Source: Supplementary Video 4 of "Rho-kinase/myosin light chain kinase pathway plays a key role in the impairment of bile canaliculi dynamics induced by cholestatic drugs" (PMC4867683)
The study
The authors use cultured human liver cells (the HepaRG line and primary hepatocytes) to ask how drugs linked to cholestasis (impaired bile flow) affect bile canaliculi, the small lumens between neighbouring hepatocytes that receive bile. They film canaliculi live and test the role of the acto-myosin regulators ROCK and MLCK.

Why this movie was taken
It is one of the drug-treatment films, to be compared with a film of untreated HepaRG cells. The cells are treated with 50 µM chlorpromazine (CPZ), a cholestatic drug. Differentiated HepaRG cultures contain hepatocyte-like and progenitor/primitive biliary-like cells. Imaging is phase contrast, greyscale, with no fluorescent marker; in their phase-contrast analysis the authors take bright objects, filtered by shape and area, as bile canaliculi. A small white box marks a region shown enlarged in the inset at upper right. One image per minute for 4 h at 37 °C, played 600x faster; no clock is printed. Scale bar 50 µm.

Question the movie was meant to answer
Do the size, shape and movements of bile canaliculi change during CPZ treatment, and if so how and when?

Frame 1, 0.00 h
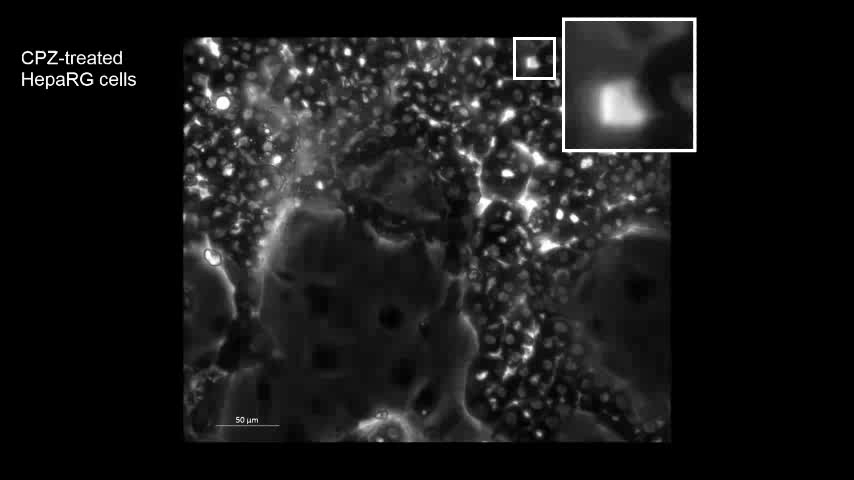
Two cell types share this culture. Hepatocyte-like cells form compact colonies of small cells with visible nuclei, while the broad, flat, darker areas between colonies are probably the progenitor/primitive biliary-like cells. Where hepatocytes meet, their apical membranes enclose a canaliculus, normally sealed by tight junctions. Transporters such as BSEP and MRP2 pump bile salts and other solutes into it, and water follows by osmosis. Actin and myosin II around the lumen squeeze and relax it, helping bile move along. ROCK and MLCK favour contraction by raising myosin light-chain phosphorylation, ROCK largely by inhibiting the phosphatase. Chlorpromazine could therefore alter lumen size through secretion, contractile tone or junctional sealing, and the movie tests whether lumens narrow, widen or stop moving.

At the start, the hepatocytes appear polarised, with many open lumens: compact bright spaces lie among the cells, and some angular or branched ones extend along cell borders. The canaliculus in the inset is an angular pocket roughly 10 µm across, wedged against neighbouring cells. Some bright material, especially the rounded bodies and colony-edge rims, may instead be detached cells or phase halo. One frame cannot show whether these lumens are pulsing or already responding to the drug; it sets the baseline.

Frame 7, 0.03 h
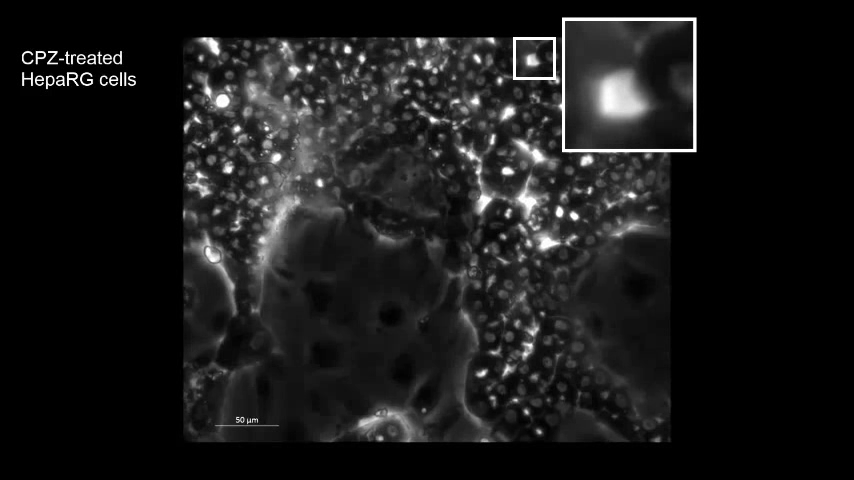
The canaliculi hold their size and shape over these first two minutes or so, with no clear squeeze or widening. The enlarged lumen stays open and angular, still about 10 µm across, and its concave side follows the rounded edge of the neighbouring hepatocyte. Its small displacement is shared by nearby cells, so it reflects field drift rather than canalicular movement, and its crisper outline comes partly from sharper image rendering. The compact and branched lumens elsewhere in the colonies also persist, as do the colony borders.

Over this short window, secretion into the lumens, drainage from them and actomyosin tension around them are probably close to balance, so any action of chlorpromazine on these processes has not yet changed lumen size visibly. This does not show that canalicular pulsing has stopped: in hepatocyte cultures, contractions can be separated by many minutes, much longer than this interval.

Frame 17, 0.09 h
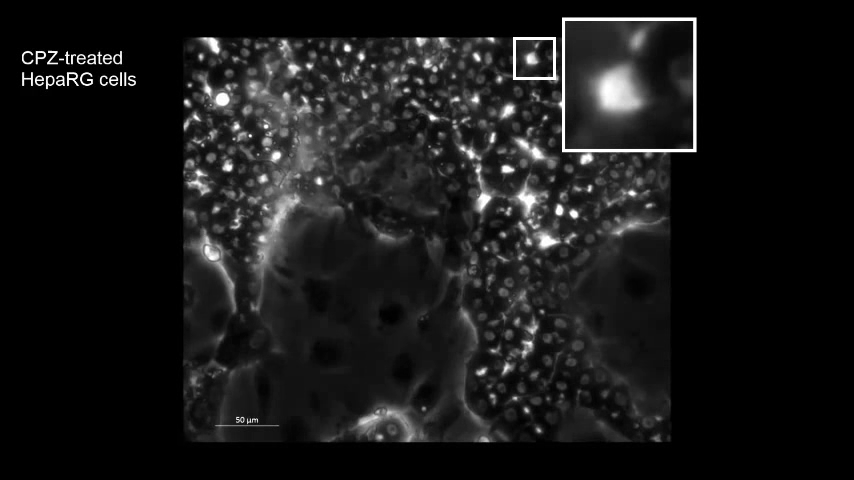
The main canaliculus still holds its volume about five minutes into the recording. The enlarged lumen remains open and keeps its concave side against the neighbouring hepatocyte, with no sustained squeeze or widening. Its edges and pointed corner have softened slightly, but the neighbour's nucleus has also faded, so a small focus change could account for this.

The one local difference lies just above it, along the same hepatocyte's border, where a faint patch has become a distinct, small, elongated bright body that persists. It may be a narrow stretch of canaliculus filling with fluid, perhaps pushed along from a connected lumen, but a vesicle or lumen coming into focus would look the same. No connection to the main lumen is resolved.

Branched and compact lumens elsewhere in the colonies keep their layout, so there is no colony-wide constriction or dilation yet. Any early effect of chlorpromazine on myosin or transporters is not visible as a change in lumen size.

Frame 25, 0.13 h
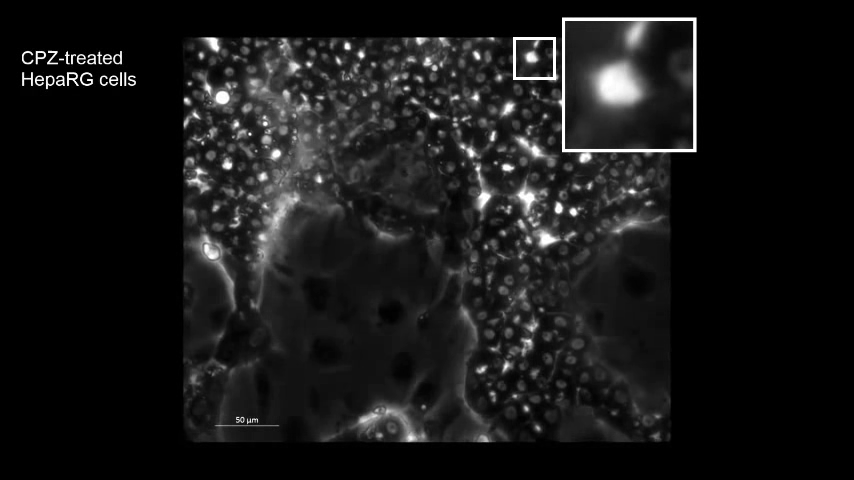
The enlarged canaliculus is starting to round up without clearly gaining size. The side that curved inward against the neighbouring hepatocyte has flattened, mostly in the last minute or so, and its lower corner is blunter. A lumen wall bows outward when fluid pressure rises relative to cortical tension, so fluid may be accumulating, or the actomyosin on the neighbour's side may be relaxing. A shift in focus could also alter this outline, and one lumen over a few minutes cannot tie the change to chlorpromazine.

The elongated body above it has grown longer and brighter along the same cell border over successive frames. This fits better with a canalicular branch filling than with a small vesicle, although focus could still contribute. A dark gap separates it from the main lumen, so fluid passing between them remains a guess. Other lumens in the colonies keep their layout, so this is still a local change, not a culture-wide response.

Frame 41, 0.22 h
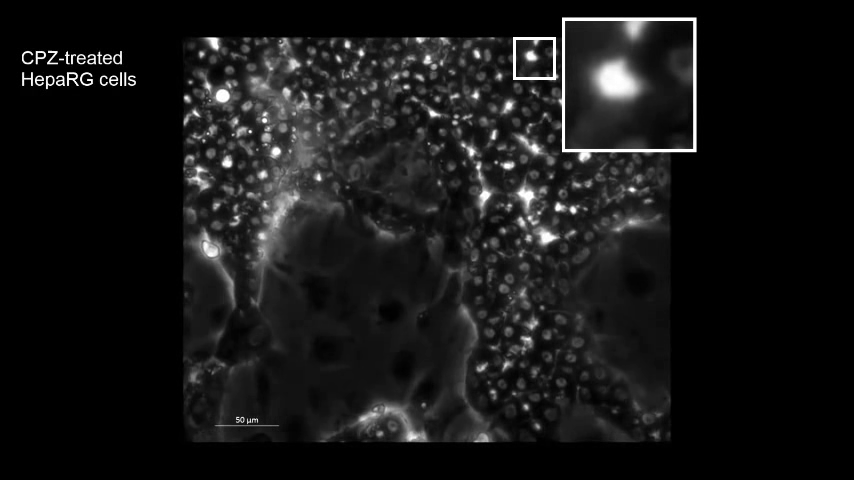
The enlarged canaliculus does not go on rounding up. Its wall beside the neighbouring hepatocyte, which had flattened, indents again over about five minutes, most clearly in the second half, and the lumen looks slightly smaller. The earlier rounding was therefore a passing change, not the start of sustained dilation. Actomyosin tension on the neighbour's side may have risen, or some fluid may have left and lowered the pressure. However, the neighbour's nucleus has sharpened, so refocusing could restore the notch too.

The elongated body above keeps its brightness, but its visible tip has drawn back from the main lumen more than shared drift explains. That gives no support to fluid passing between them.

Deeper in the colony, one of two adjacent compact lumens narrows and a small bright bridge appears between them, perhaps fluid entering a connecting channel, although focus could also reveal this. The larger branched lumens keep their layout, so no culture-wide response to chlorpromazine is evident.

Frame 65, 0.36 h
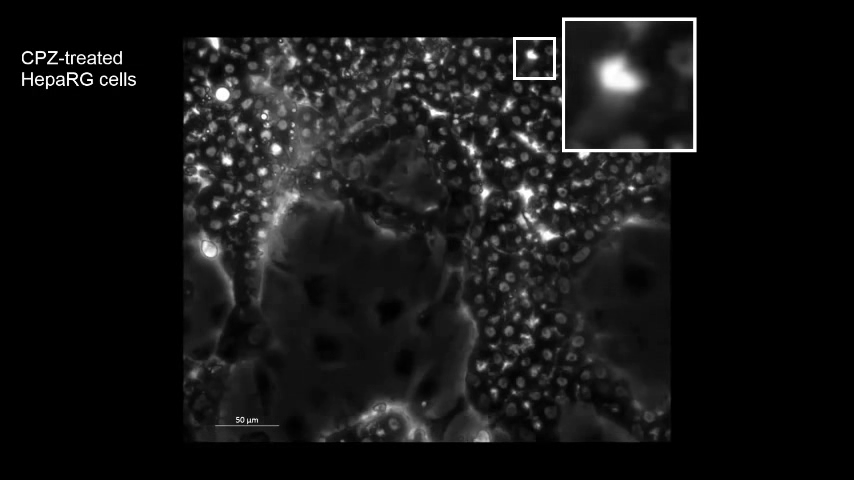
The enlarged canaliculus continues to narrow, from about 74 to 63 µm². Its notch beside the neighbouring hepatocyte deepens, mostly towards the end of these eight minutes, and its outer and lower margins draw in. Because margins away from the notch also retreat, some fluid has probably left, pushed out by rising actomyosin tension, or secretion has slackened. The elongated body above fades at about 0.26-0.29 h and stays faint, so this branch has emptied or moved out of focus. The main lumen does not swell as it fades, which again argues against transfer into it.

Deeper in the colony, the star-shaped lumen and the triangular one below it become linked by a more continuous bright band from about 0.29 h, while the triangular lumen looks smaller. Fluid may be spreading into narrow canalicular channels between them. One of the two adjacent compact lumens has shrunk to less than half its starting area, and several elongated lumens look slimmer. About one compact lumen in seven is now at least 30% dimmer than early in the recording, against almost none over the same span of the untreated film of this field. Nuclei keep nearly the same sharpness as five minutes into the recording, so focus alone is a poor explanation. Chlorpromazine is probably starting to raise tone, but the response is still mild and uneven.

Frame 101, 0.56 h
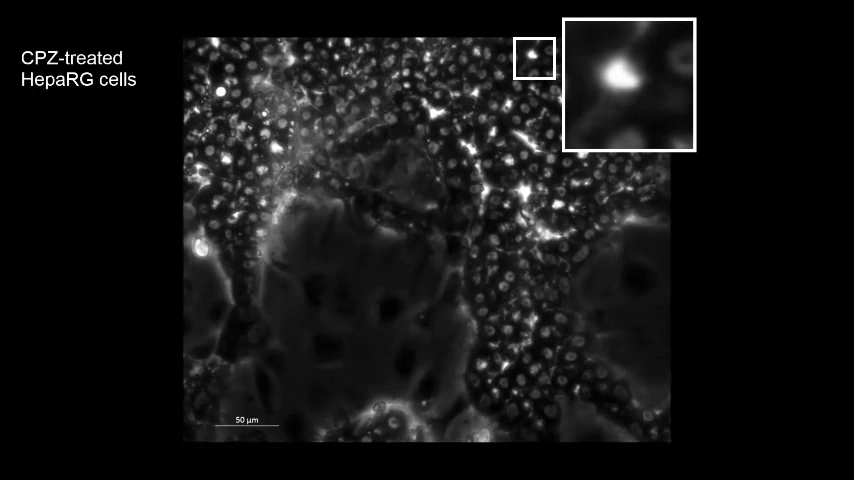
The enlarged canaliculus keeps shrinking, from about 63 to 49 µm², so it has lost nearly half its starting area in little more than half an hour. Its shape no longer follows the earlier trend: the outer margin draws in while the notch beside the neighbouring hepatocyte becomes shallower, leaving a compact, nearly triangular lumen. A deepening squeeze from that neighbour therefore doesn't explain the shrinkage; fluid loss with tension spread around the wall is more likely. The faint branch above returns as a thin strand reaching toward the lumen, so its earlier fading did not mean that the channel had disappeared. The strand could carry outflow, but a focus change could also reveal it.

Deeper in the colony, the star-shaped lumen pulls in its arms and the elongated lumens stay slim, while bright material below the star becomes broader and patchier. Fluid may be redistributing among narrow channels. In the left colony, a large round body shrinks abruptly around 0.49-0.53 h, perhaps a swollen lumen emptying or a detached cell collapsing. About a quarter of the compact lumens have now dimmed by 30% or more, against about 2% at the same point in the untreated film of this field. Constriction during chlorpromazine treatment is therefore becoming convincing, although its molecular cause is not shown.

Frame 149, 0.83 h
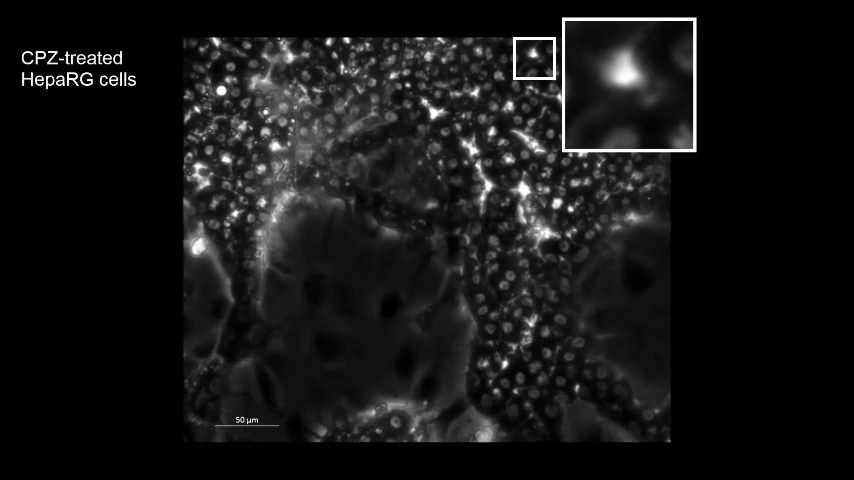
The enlarged canaliculus is changing shape more than it is losing size. It draws out a narrow apex toward the faint branch above, mostly after 0.65 h, while its lower corner pulls back and blunts. Tension at the neighbouring borders is probably redistributing around the wall. The branch itself fades as the apex extends, so fluid being pushed into it is not supported. A small, faint body appears beside the retreating corner from about 0.69 h and persists, perhaps a fine side channel or a pinched-off pocket. The lumen's softer edge and altered nuclei suggest that focus contributes.

Deeper in the colony, the channel descending from the star-shaped lumen thickens between about 0.65 and 0.69 h and stays filled. Below it, the former horizontal band loses its outer end and gathers into a compact, spiky patch. This fits fluid moving between connected lumens under local contraction, though flow itself is not visible. Most other lumens remain slim but open, so the response is still uneven, with neither general dilation nor closure.

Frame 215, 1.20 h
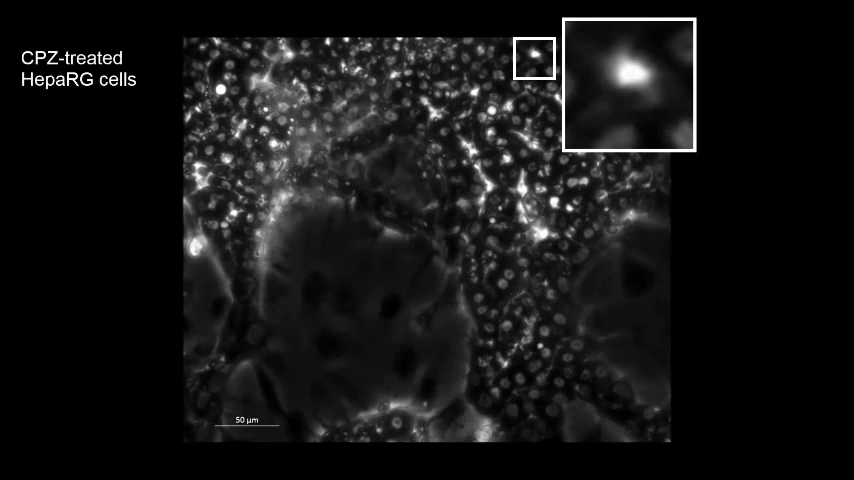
The enlarged canaliculus squeezes partly and then refills. Its area falls from about 48 to 34 µm² by 0.91 h and climbs back to about 47 µm² by 1.20 h, a slow contraction and recovery that shows its walls still move under chlorpromazine. Meanwhile its apex toward the upper branch is gradually lost, and the side that had retreated pushes out into a blunt point, clearly by 1.01-1.07 h. Tension around it, and probably the fluid inside, keeps shifting. The faint body beside that corner dims into haze as the point approaches, which fits a side channel better than a pinched-off pocket, though no joining is resolved and focus may contribute.

Elsewhere in the colony, constriction spreads. The star-shaped lumen slims to a narrow spike, and the long branched lumen beside it thins into a more broken strand, mostly after 1.07 h, while nearby nuclei stay sharp. About half of the compact lumens have now lost at least 30% of their brightness, up from a third at the start of this interval; in the untreated film of this field it is about 4% at the same time. Actomyosin contraction with fluid loss is likely, and chlorpromazine is probably driving it. A round, bright body appears abruptly among the hepatocytes at about 1.15 h, perhaps a swollen pocket or a rounding cell, so the response remains uneven.

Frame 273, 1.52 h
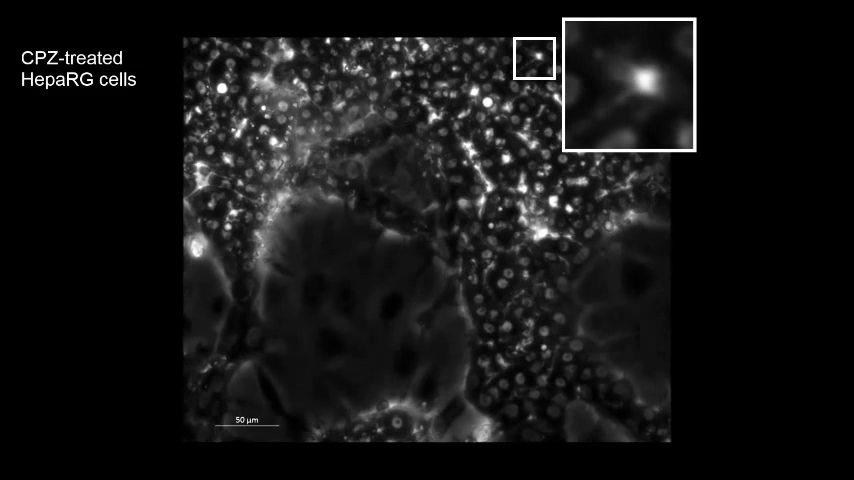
The enlarged canaliculus now contracts more clearly, and unevenly. The side facing the upper branch draws in while the opposite side moves outward, so a lumen about 9 µm wide becomes a compact one about 6 µm across. Its area falls from about 47 to 27 µm², mostly after 1.30 h. The nuclei below it barely move, so the shift is real remodelling, not drift. Local actomyosin shortening with fluid loss is probable.

As it shrinks, a faint straight strand becomes visible from about 1.36 h, running from the lumen between neighbouring hepatocytes, and sharpens by 1.52 h. It could be a narrow channel taking outflow, or a cell border pulled taut by the contracting lumen; a focus change could also reveal it, and no flow is seen.

Deeper in the colony, the star-shaped lumen's spike and the channel below it shrink further and fade, but the long branched lumen holds. One of the two adjacent compact lumens, which had shrunk early, is slowly regaining size, so narrowing can reverse during chlorpromazine treatment. The round body among the hepatocytes persists and enlarges by about 40% in area by 1.36 h. The share of dimmed lumens barely rises now, so the wave of constriction is levelling off. This is consistent with chlorpromazine raising contractile tone, unevenly.

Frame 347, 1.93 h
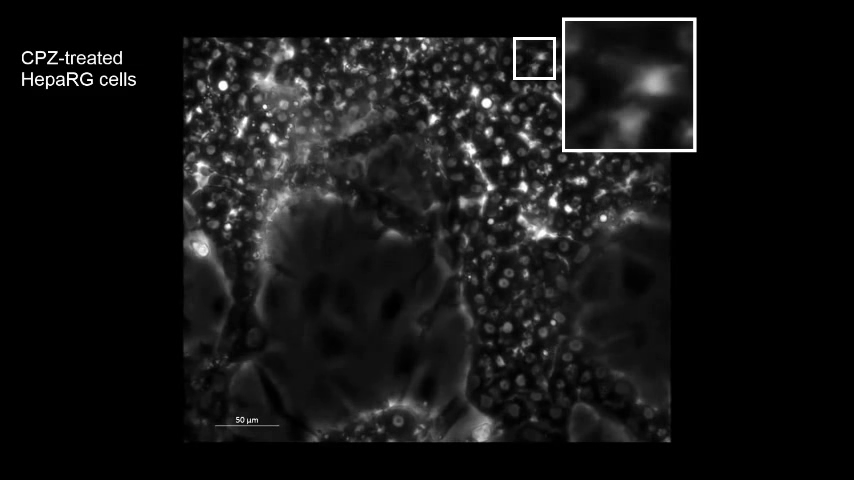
The enlarged canaliculus tightens a little more, to about 5 µm across by 1.74 h, then dims and spreads sideways, losing contents or definition. A softer outline suggests that a focus shift may contribute. The strand beside it develops a faint knot from about 1.7 h, and a second knot lies nearby. At 1.93 h, in the last image, the knots give way to a brighter triangular body between the hepatocytes. Fluid collecting where cells meet could look like this, but so could a moving bleb or a particle, and one image cannot show that a pocket has filled. No open connection to the main lumen is seen.

Deeper in the colony, a hazy pocket extends to meet the lower arm of the long branched lumen from about 1.73 h, while that lumen's middle stretch thins. Contraction there is probably redistributing fluid as much as removing it. The star-shaped lumen's spike shortens, but the large round body holds its size. At the colony edge, a small body that had been flickering becomes bright from about 1.8 h. Chlorpromazine-treated lumens are therefore still remodelling, with local constriction and local filling side by side rather than uniform closure.

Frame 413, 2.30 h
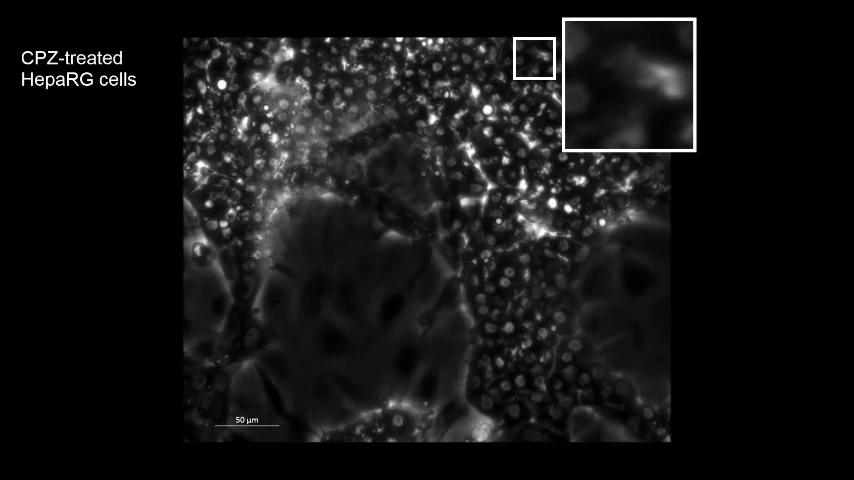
The enlarged canaliculus stops looking like a compact pocket and is drawn out into a narrow, bent strip. It spreads along the hepatocyte borders from about 2.06 h and dims, then its lower side indents by 2.30 h. Its walls are probably being pulled unevenly by actomyosin while fluid is lost or spread more thinly, although the soft outline again allows some focus change. The triangular body below it is gone within two minutes, by 1.97 h, so it was a flicker and not a lumen filling with squeezed-out fluid.

Deeper in the colony, the two adjacent compact lumens behave differently. One rounds up by about 2.12 h as its extension breaks off into a separate bead, which fits a side channel pinching shut. Its neighbour enlarges by about 15%, continuing to regain size without becoming rounder. A third compact lumen, above the star-shaped one, stays large until about 2.27 h and then loses roughly half its area by 2.30 h, an abrupt emptying or rupture in about two minutes.

The long branched lumen stays thin but continuous, and the large round body persists. Under chlorpromazine, lumens now diverge: some flatten, some hold or regain volume, and one suddenly gives way.

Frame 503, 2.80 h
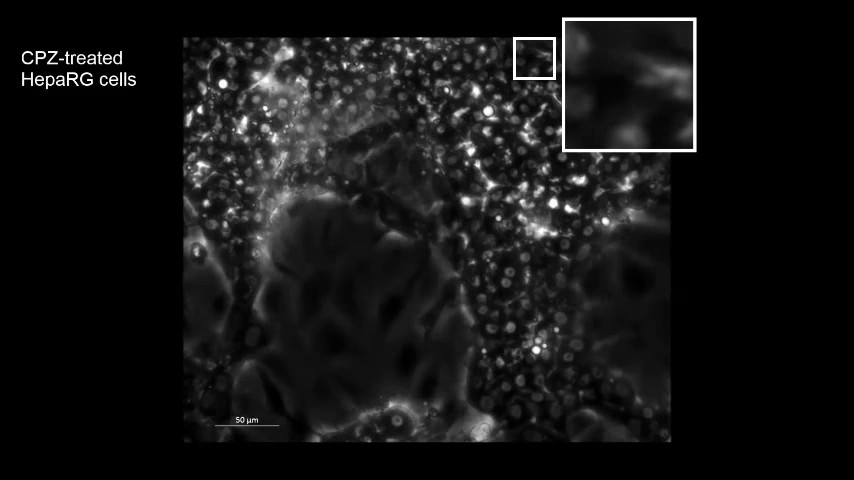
The enlarged canaliculus flattens further, and its single bent strip becomes two faint streaks along the hepatocyte borders, with a dim patch left where its lower limb was. The change is gradual, and clearest after about 2.55 h. Fluid loss with its walls drawn together is probable, but the streaks are too soft to show whether the lumen has closed or moved partly out of focus.

Deeper in the colony, the compact lumen above the star-shaped one finishes collapsing by about 2.42 h and leaves a scatter of specks, while the two adjacent compact lumens near it stay bright. The long branched lumen breaks up: its upper stretch shortens and a gap opens below its compact upper end, while the fork persists and a thin strand now runs from it to the star-shaped lumen. Below the star, bright material gathers into several rounded patches. Contraction is probably dividing some channels into isolated pockets while another channel fills or comes into view.

An abrupt event also lies in the lower colony, where small spherical bodies emerge among hepatocytes at about 2.32 h, dim briefly, then brighten from about 2.43 h and multiply into a persistent cluster. They could be swollen lumen pockets, but membrane blebs from a stressed cell fit their roundness better, so chlorpromazine toxicity is possible.

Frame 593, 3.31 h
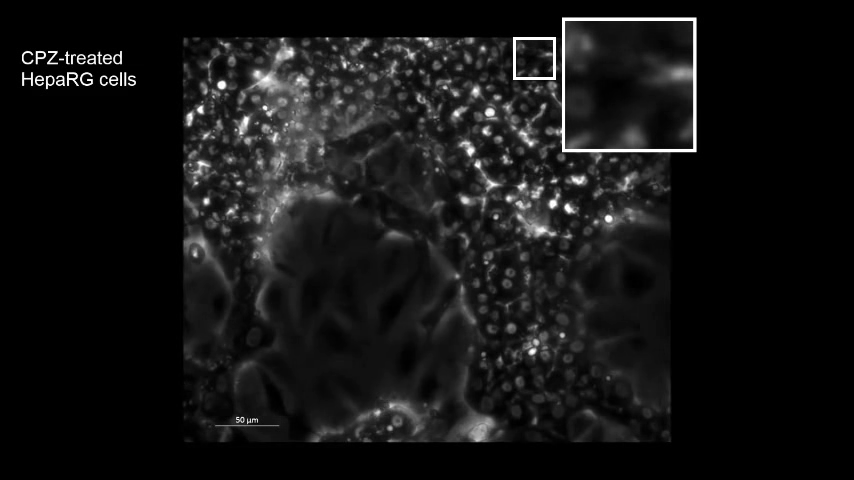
The enlarged canaliculus has narrowed to a slit. Its two faint streaks merge into one brighter line along the hepatocyte border by about 3.06 h, while the dim patch at its former lower limb is lost. The walls have probably drawn together as fluid left. Because the line sharpens rather than simply fading, loss of focus alone is a poor explanation. Its outer end now reaches the border of the enlarged view, so its length and complete closure cannot be judged.

Deeper in the colony, constriction is selective. Patches below the star-shaped lumen break into smaller, lacy pieces from about 3.14 h, and one of the two adjacent compact lumens regains a beaded extension as its body shrinks slightly. The fork of the long branched lumen stays continuous and its strand toward the star-shaped lumen remains, so its break-up has not spread further.

The lower spherical cluster merges into an elongated body near 3.14 h, dims by 3.22 h, then partly brightens. A body at the colony edge also dims and reappears twice. Such rapid reshaping fits blebbing, stressed cells better than stable swollen lumens, though changes in height could contribute. Chlorpromazine toxicity remains possible.

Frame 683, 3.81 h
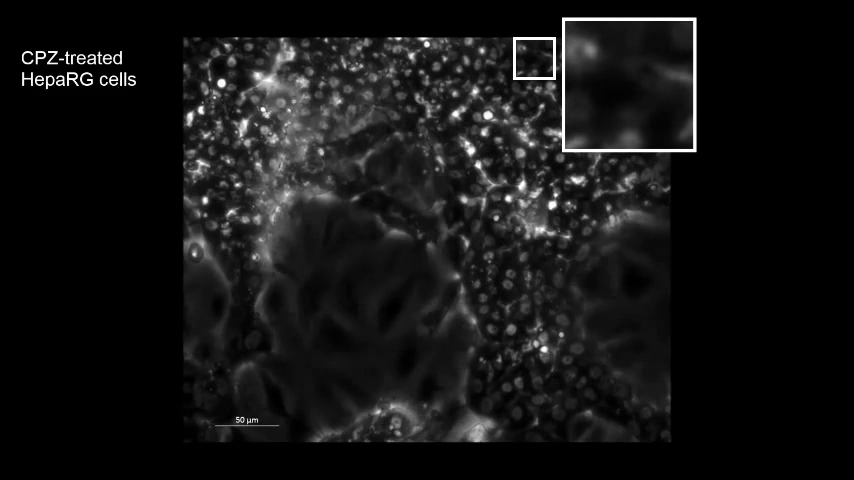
The enlarged canaliculus stays a slit and thins further, its visible line dimming gradually and tilting along the hepatocyte border with no refilling in the part still in view. Sustained wall tension with little fluid left inside is the likeliest state. However, a nearby nucleus also blurs, and the line runs out of the enlarged view, so the dimming alone cannot prove closure.

Deeper in the colony, the two adjacent compact lumens part ways. One stays compact and bright. The other, which had slowly regained its starting size, develops a dark centre by about 3.47 h, becomes a broken ring, then collapses between 3.64 and 3.73 h into a cluster of small specks. Its neighbour stays bright, so focus is a poor explanation. This repeats the collapse of the lumen above the star-shaped one: a refilled lumen may have ruptured or been constricted into vesicles, but such granular break-up also fits a dying, blebbing cell.

The fork of the long branched lumen persists. The colony-edge body returns to its earlier brightness at about 3.42 h and again near 3.7 h, then fades. Late chlorpromazine exposure thus shows persistent narrowing, surviving open channels and probable local injury, not uniform dilation.

